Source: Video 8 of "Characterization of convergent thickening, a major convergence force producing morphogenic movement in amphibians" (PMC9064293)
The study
The authors isolate parts of the marginal zone, the ring of tissue around the early frog gastrula, and study which shape changes and forces each part produces by itself, using explants, tissue affinity assays and mechanical measurements.

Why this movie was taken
It is an example of a ventral 180° explant, used to study ventral tissue away from the dorsal side. The ventral halves of two marginal zones are pressed together inner face to inner face under cover glass so that their edges heal. Each includes the non-involuting marginal zone (NIMZ) and the involuting marginal zone (IMZ); the paper describes the IMZ in such explants as the lower, generally less densely pigmented region. Single greyscale view; no fluorescent marker is mentioned, and dark and light reflect natural pigment. No treatment is stated. It begins at control stage 9.5 (0.9 h before gastrulation onset), 3 min per frame, 8 h elapsed; the file contains repeated frames. White scale bar 500 µm.

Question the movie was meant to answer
How do the shape and outline of the isolated ventral marginal zone, and of its NIMZ and IMZ regions, behave over time?

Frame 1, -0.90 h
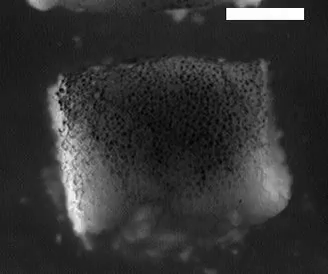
This sandwich of two ventral marginal zones isolates tissue that, in the embryo, rings the blastopore opposite the dorsal organizer. Its animal part, the NIMZ, stays outside and normally spreads over the embryo; its vegetal part, the IMZ, is mostly prospective mesoderm that rolls inside. Each has a superficial epithelium over deep mesenchymal cells. Known ways to narrow the ring include convergent thickening, in which IMZ tissue shortens around the circumference and gets thicker, and convergent extension, in which deep cells intercalate mediolaterally and lengthen the tissue. The latter is strongest dorsally, so a ventral explant tests what the IMZ can do largely without it, and without most of the vegetal endoderm or blastocoel roof pulling or pushing. In related work such explants are cut just below the IMZ's vegetal edge, so they keep the prospective bottle cells (PMC5896886).

At 0.9 h before gastrulation onset, the explant still has its dissected shape, a broad slab roughly 1.4 mm wide with fairly straight cut sides, and shows no obvious narrowing. The NIMZ epithelium is a mosaic of darkly pigmented cells, grading into the paler, yolkier IMZ. Pale tissue along the sides is probably exposed deep cells at margins not yet fully healed, and the vegetal edge is ragged with loose cells. If the IMZ generates its own convergence, its width should fall relative to the NIMZ.

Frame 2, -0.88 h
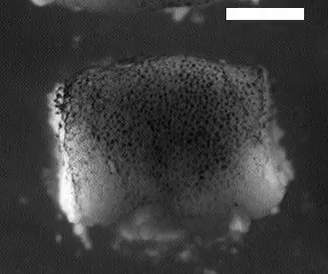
The explant is still adjusting to being cut and sandwiched rather than gastrulating. The ventral IMZ has not narrowed: its lower flank on one side now sits about 40 µm farther out, while that flank's vegetal tip has drawn up toward the NIMZ and the animal corners have become blunter.

Along that flank, the pale strip of probable deep cells is broader, and the pigmented epithelium beside it ends at a sharper, straighter border; tissue and empty background brightened together, so brightness itself says nothing about the cells. A cut epithelium under tension can recoil and pull on its margin within minutes, and freshly cut Xenopus marginal zones do shorten rapidly in the first three minutes (PMC5896886), so the sheet is probably gathering along its edge while soft deep tissue bulges past it. Sliding or tilting of the two halves under the cover glass could also expose more of the cut face. In either case, the margins have not yet sealed. This quick rounding looks like relaxation and early wound healing, and is not evidence of convergent thickening.

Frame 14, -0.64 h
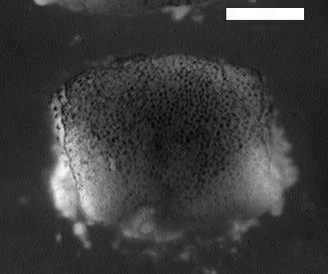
Deep cells are bulging out of the cut flanks of the IMZ faster than the epithelium can cover them, so the vegetal half has widened instead of converging. On one flank the thin pale strip has swollen over about 14 minutes into a rounded lobe whose outer face moved roughly 60 µm outward, mostly in the first half of the interval. The opposite flank spread a little less. The pigmented epithelium hardly followed: its margin beside the larger lobe has become a continuous dark crease that slants slightly inward toward the vegetal end.

Bulging on both sides argues against one half simply sliding sideways, and fits soft mesenchyme squeezed out by cover-glass pressure and a tense epithelial rim. The crease may be contracting actomyosin gathering pigment at the cut edge, though a fold would look similar. The NIMZ corners have rounded further, as healing margins do. None of this yet shows convergent thickening; the flanks remain unsealed.

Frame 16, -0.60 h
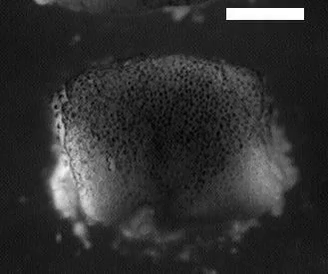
The explant holds its shape over these roughly two minutes, so the outward bulging of the IMZ flanks has slowed or paused. The outer faces of both pale lobes stay where they were, as do the blunt NIMZ corners and the loose cells along the vegetal edge. Individual pigmented cells near the NIMZ-IMZ transition can be matched between the two frames and keep nearly the same spacing, so the epithelium is neither shearing nor narrowing measurably. The slight dimming affects the background and tissue together and probably reflects exposure, not pigment moving into the cells.

A pause after fast early spreading is what would be expected if soft deep tissue was settling under the cover glass and the tension released by cutting had mostly dissipated, although one short interval cannot establish that. The epithelium still stops at the crease without covering the larger lobe, so healing there is incomplete, and the IMZ shows no convergence yet.

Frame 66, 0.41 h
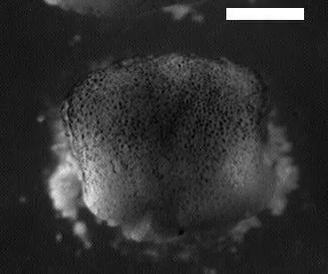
The ventral IMZ has begun to narrow, and its surface also lengthens from animal to vegetal. Over this hour, surface cells spread along that axis by about 14% while the sheet narrows by only 3-4%, most of it after gastrulation onset. Upper IMZ and NIMZ cells move about 30 µm animally, whereas the lowest visible IMZ cells edge roughly 10 µm vegetally.

The narrowing is one-sided. The epithelial margin beside the larger lobe barely moves until about 0.1 h, then draws inward by some 30 to 50 µm, opening a cleft. Surface cells inside that flank shift inward by 25-45 µm, against 15-20 µm near the midline and about 10 µm in the same direction toward the far flank, so tissue between them is shortening circumferentially rather than the whole explant sliding.

Both deep-cell lobes stay put, probably stuck to the dish or glass and no longer mechanically part of the explant. Earlier outer-outline widths, which included them, therefore understate convergence.

The timing fits early convergent thickening, but the IMZ sheet gains area, which thickening alone would not give. Flattening under the cover glass, or healing epithelium drawn over the cut edges, could stretch it, and the NIMZ corner and vegetal margin do round off. Thickness cannot be measured from this face view.

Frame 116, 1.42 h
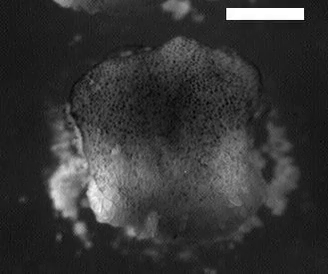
The ventral IMZ keeps converging, while the NIMZ bulges away from it and the explant takes on a waist. Just vegetal to the NIMZ-IMZ transition, the flanks approach by roughly 10% (about 1.2 to 1.1 mm), and the IMZ surface itself narrows by 7-8%, whereas the NIMZ surface widens slightly. The flank opposite the first cleft pulls free of its stationary deep-cell lobe. After about 0.6 h, the middle of the animal margin advances steadily, reaching about 120 µm, whereas the vegetal margin hardly moves.

Most surface cells move animally by about 80 µm, and the dark cluster in the IMZ by about 60 µm, so NIMZ spreading alone cannot explain the advance. The IMZ's animal-vegetal length stays the same within error. Its surface is therefore moving animally rather than stretching, and new surface must appear behind it. Large, probably yolk-rich cells at one vegetal corner fit tissue turning into view from the vegetal edge. The paler look of the IMZ is not new tissue, because the same followed cells brighten; surface slope probably contributes.

Probably the narrowing IMZ thickens and squeezes tissue animally; contracting healed margins could also help. The lack of vegetal extension argues against strong dorsal-type convergent extension, but thickness remains unseen.

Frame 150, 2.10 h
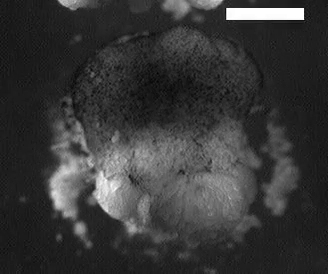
Ventral bottle cells now appear to be forming in the IMZ, and the whole superficial sheet is moving animally and leaving large pale cells behind it. A dark pigmented streak appears beside the pale vegetal corner by about 1.5-1.6 h and intensifies, with fine lines converging on it. A second focus forms nearer the midline by about 1.9 h, and more dark puckers follow on the far side. In embryos, apical constriction concentrates surface pigment and stretches neighbouring cells this way, and ventral bottle cells form well after dorsal ones. Wound puckering could look similar, but these foci lie within the epithelium.

The pigmented cells of these foci travel roughly 100-150 µm animally, against about 65 µm for the animal margin, so the sheet between them bunches up: IMZ and NIMZ each shorten by about 6% along that axis while the IMZ narrows by about 7% and the NIMZ does not. Loss of IMZ area in both directions is what convergent thickening would produce. Vegetal to the broken line, large pale cells, probably vegetal endoderm, come into view and round up into two swellings, the broader emerging after about 1.75 h. Constriction grooves also make adjacent tissue bulge. The explant's vegetal end still does not extend.

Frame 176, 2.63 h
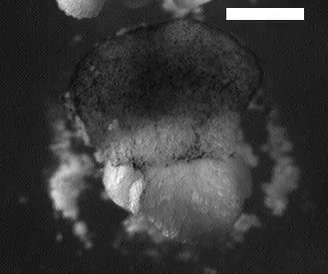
The ventral bottle-cell field is maturing into a groove, which strengthens the case against wound puckering. By about 2.45 h the scattered foci beside the larger swelling have joined into a nearly continuous dark line, and by 2.63 h it runs almost to the streak by the smaller swelling. The streak and the midline focus are also drawing closer together, and the IMZ surface narrows by 4-5%, so the IMZ is shortening circumferentially, as apical constriction and convergent thickening would both produce.

The line moves steadily animalward by roughly 85 µm, farther than the NIMZ's animal margin (about 35 µm). The pale IMZ does not absorb the difference, since its surface keeps or slightly gains height. Instead the NIMZ surface shortens by about 5%, and cells near its animal margin move faster than the margin does, as if curving out of view. There is therefore no sign here of IMZ rolling under a ventral lip.

Vegetal to the groove, the probable endoderm's outline narrows by somewhat under 10%; its smaller swelling shrinks most, and a neighbouring fold stands out. The larger swelling's face lengthens by about half animal-vegetally, as expected of a dome turning into view or stretched behind the moving groove. The vegetal end still does not clearly extend.

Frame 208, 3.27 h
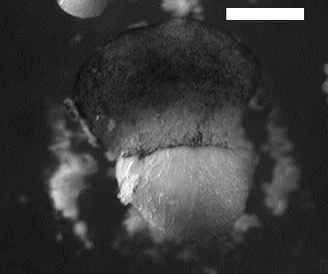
The ventral bottle-cell line has closed into a continuous, sharply edged groove, and the tissue around it is still converging. The gap between the streak and midline focus fills by about 2.9 h. The scattered midline pigment then compacts into a narrower line, probably because constricted apices are sinking into the fold.

The groove advances roughly 70 µm animalward, but the NIMZ-IMZ pigment transition moves with it and the pale IMZ keeps nearly the same height, so IMZ is not visibly rolling under here. Instead the NIMZ surface shortens by about 6%, because its animal margin has stalled. Its outline narrows by about 4% although its surface cells do not draw together, so its edges are probably curving out of view.

The lower IMZ and probable endoderm narrow about 7% in outline, almost entirely from the flank with the smaller swelling, which is being squeezed against its neighbour; the two foci come about 5% closer. The middle of the endoderm is not compressed: its surface lengthens by more than a third animal-vegetally and widens a little, as a dome bulging or turning toward the viewer would. Fine animal-vegetal ridges on it therefore fit stretch along that axis, perhaps pull toward the constricting apices, better than circumferential crowding.

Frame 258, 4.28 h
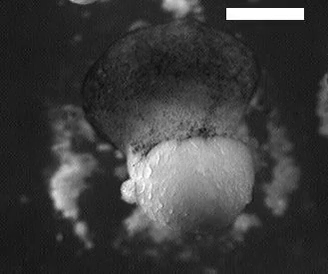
The IMZ is still converging, but the apical constriction along its vegetal border may now be easing. At the groove the outline narrows by about 10%, whereas the middle of the IMZ surface narrows by only about 3%, so much of this change lies at the flanks, by shortening there or by curving out of view. The midline pigment focus also drifts about 35 µm away from the flank with the smaller swelling, so part of that flank's inward shift is displacement of the tissue.

Along the IMZ side, and most clearly at the focus by the smaller swelling, the compact line loosens into a speckled band after about 3.8 h; the midline focus itself stays dark and tight. Late bottle cells respread in embryos, which could explain this, though endoderm bulging over the groove or a tilting lip could also change the pigment pattern.

The probable endoderm changes from a tapering slab to a rounded dome with a sharp shoulder, as expected if convergence gathers it into a thicker mass. The folded flap beside the smaller swelling rounds up into a knob by about 3.8 h, while the swelling itself flattens into a narrow band and large cells beside it bulge individually. The groove advances up to 55 µm with the pigment transition, so the pale IMZ stays about as tall while the visible NIMZ shortens by about 7% and narrows by about 4%. There is still no sustained vegetal extension.

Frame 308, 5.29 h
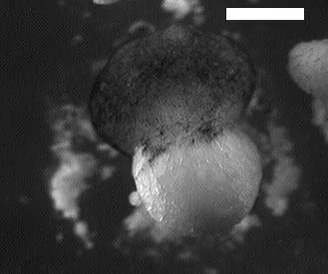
The ventral marginal zone is still drawing together, but it has stopped advancing animalward and is rounding up. The waist narrows by about 7%. The two pigment foci also move roughly 9% closer together, so the convergence is partly real shortening, although both foci and the endoderm shift toward the flank away from the knob and the border tilts.

The visible NIMZ loses about 7% of its width from both flanks and its animal margin withdraws some 35 µm, leaving a rim of loose cells outside. Loss in both directions fits thickening or curling out of view, not epibolic spreading.

The overhanging endodermal shoulder softens from about 4.8 h, and dark cells separate along a ragged border. This supports bottle-cell respreading, though tilting could blur the groove too. The nearby IMZ also darkens, perhaps from dispersing pigment or changing slope.

Beside the shrinking knob, rounded endodermal cells pack into an elongated animal-vegetal band, as expected under circumferential compression. The dome itself widens slightly, with no clear vegetal extension.

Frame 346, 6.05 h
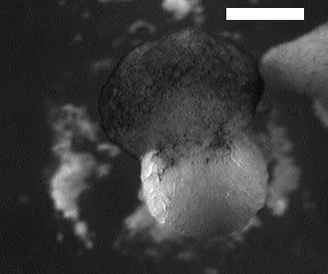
The ventral explant's convergence has slowed, and its pigmented bottle-cell border is now moving vegetally. The two pigment foci keep almost the same spacing, the IMZ surface and the endoderm each narrow by only about 2%, and the NIMZ keeps its width. Most flank motion is the whole explant drifting some 40-55 µm past its stationary shed lobes. Surface cells shift farther in that direction, about 80 µm, so the explant is probably also turning slightly about its long axis.

The midline border descends gradually by roughly 70-80 µm, while the animal margin withdraws only about 30 µm. IMZ cells descend with the border as a block and the IMZ keeps its height; it is the NIMZ that lengthens, by about 9%, and the exposed endodermal dome that shortens. The border's descent is thus mainly movement of the IMZ, not bottle cells spreading over their neighbours, although the focus farther from the knob does stretch animal-vegetally and loses some contrast, as partial respreading might produce. IMZ sliding over the endoderm, or the explant tilting, could move the border this way. There is little vegetal lengthening overall, so this is not clear convergent extension.

Beside the knob, now mostly hidden, pigmented tissue extends down a deepening cleft, making the endodermal band a distinct fold. A neighbouring piece of tissue reaches the NIMZ flank by the end, so contact may affect later shape.

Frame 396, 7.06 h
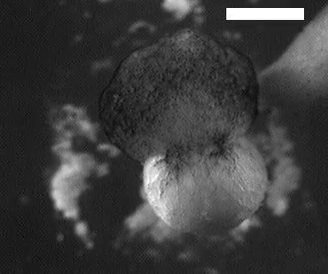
The ventral explant is still cinching slowly at its waist, where pigmented IMZ meets probable endoderm. The waist outline narrows by about 5-7%, although one side is partly hidden by a shed lobe, against 2-3% for the NIMZ and the endodermal dome. The IMZ surface narrows by only about 2%, much the same slow rate as in the previous hour, so convergence is lingering rather than restarting. The two pigment foci move closer by roughly 8-9%, mainly as the one near the knob shifts inward.

The focus farther from the knob darkens again, most clearly by about 6.5 h, and a fan of ridges on the far endodermal flank converges on it, but its dark area does not shrink. Renewed apical constriction, circumferential crowding by the IMZ, or the surface turning to a steeper angle could all do this, so simple respreading of the bottle cells is no longer the obvious reading.

The border slides another 55 µm or so vegetally and the NIMZ surface lengthens again by about 6-8%, becoming peaked animally and flatter along its flanks; contact with the neighbouring tissue may contribute on one side. The endodermal band beside the cleft smooths and blends into the dome, as if packed cells are evening out. Overall length barely changes, so convergence still produces no clear extension.

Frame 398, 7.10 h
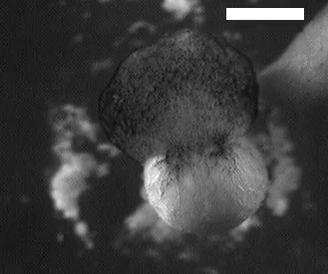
The ventral explant holds its shape over these two minutes or so, which is expected if the renewed cinching is slow. At last hour's average rate, the waist would narrow by only a few micrometres per frame, too little to resolve here. The two pigment foci keep the same spacing and remain dark and compact, so the bottle cells, if that is what they are, neither respread nor visibly constrict further. The NIMZ keeps its animal peak and the vegetal outline stays put, with no sign of extension.

The ridges on the far endodermal flank look slightly more broken, and the fold beside the cleft a little clearer. Both differences are close to image noise and do not establish that tension has changed. The stability does argue against a sudden recoil or slip between the sandwiched halves, but it cannot separate active constriction from crowding by the converging IMZ.

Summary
The ventral marginal zone narrows by itself, chiefly in its IMZ. From -0.9 to -0.6 h the cut slab rounded and soft deep cells bulged from its flanks. The IMZ surface then lengthened animal-vegetally by about 14% while starting to narrow; the epithelial flanks drew inward from about 0.1 h, leaving stationary deep-cell lobes, and a waist formed by 1.4 h as the NIMZ bulged animally. Pigment foci, probably ventral bottle cells, appeared from about 1.5 h, moved animally with the sheet and joined into a groove by 2.9 h. Large pale cells, probably vegetal endoderm, came into view behind it and gathered into a dome by 4.3 h.

IMZ convergence was fastest at about 1.4-2.6 h and slowed after 5.3 h to some 2-3% per hour, continuing to the end as the border slid back vegetally. Overall length rose from roughly 1.1-1.2 to 1.4 mm by 2.6 h, then fell to about 1.3 mm, without a sustained vegetal extension. This pattern fits convergent thickening: IMZ shortens circumferentially and tissue bunches up beside it. Apical constriction and contracting healed margins may have contributed.

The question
The movie answers this partly. Outline is clear: a broad slab (-0.90 h) becomes a waisted body with a rounded NIMZ and a vegetal dome (2.63, 5.29, 7.10 h). Near the lower IMZ, outline width falls from roughly 1.25 mm, excluding the shed lobes, to about 0.7 mm, a loss near 40-45%. Cells followed in the middle of the IMZ surface draw together by about a third, so the rest lies at the flanks, by stronger shortening or by curving away. The NIMZ outline falls from about 1.3 to 1.0 mm, yet the middle of its surface ends no narrower, so its loss is mostly at curving edges. Strong dorsal-type extension is absent; the paper's dorsal 180° explant grows a long tail over similar times.

Thickness, deep cells and the opposite face are invisible here, so convergent thickening is inferred. It agrees with sections of other ventral 180° explants, whose cross-section enlarges until a plateau (PMC5896886), and with the paper's side-view movie, where double ventral IMZ explants rise from about 0.65 to 0.95 mm while double NIMZ explants stay thin. Without lineage labels, the IMZ's limits are approximate, and one explant cannot show typical behaviour.

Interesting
1. After 3.8 h the pigment focus on one flank loosened while the midline focus stayed tight, weakened near 6.0 h and darkened again by about 6.5 h without shrinking. Bottle cells might respread unevenly and constrict again, or tilt and crowding might change how they look. I am fairly confident of the loosening, less of the later darkening, and not of the cause. Membrane and myosin imaging, with laser cuts beside the foci, could separate active from passive change.

2. The pale IMZ band, obvious at 2.63 h, is much darker by 5.29-7.10 h, yet the same surface cells can be followed throughout, and they had brightened earlier. The NIMZ therefore need not have replaced them. Changing surface slope probably explains much of it, with pigment movement possible; confidence is moderate. Photoconverted IMZ patches followed in optical sections would show whether any tissue goes inside.

3. The NIMZ surface shortened animal-vegetally by about a quarter up to 5.3 h, while its margin first advanced and then withdrew, and then lengthened again by some 15% as the IMZ slid back vegetally. It may be compressed and then released by IMZ movement rather than spreading by itself. Confidence is moderate for the shape change, low for the cause. NIMZ-only explants, and ventral explants with blastocoel roof attached, would test this.

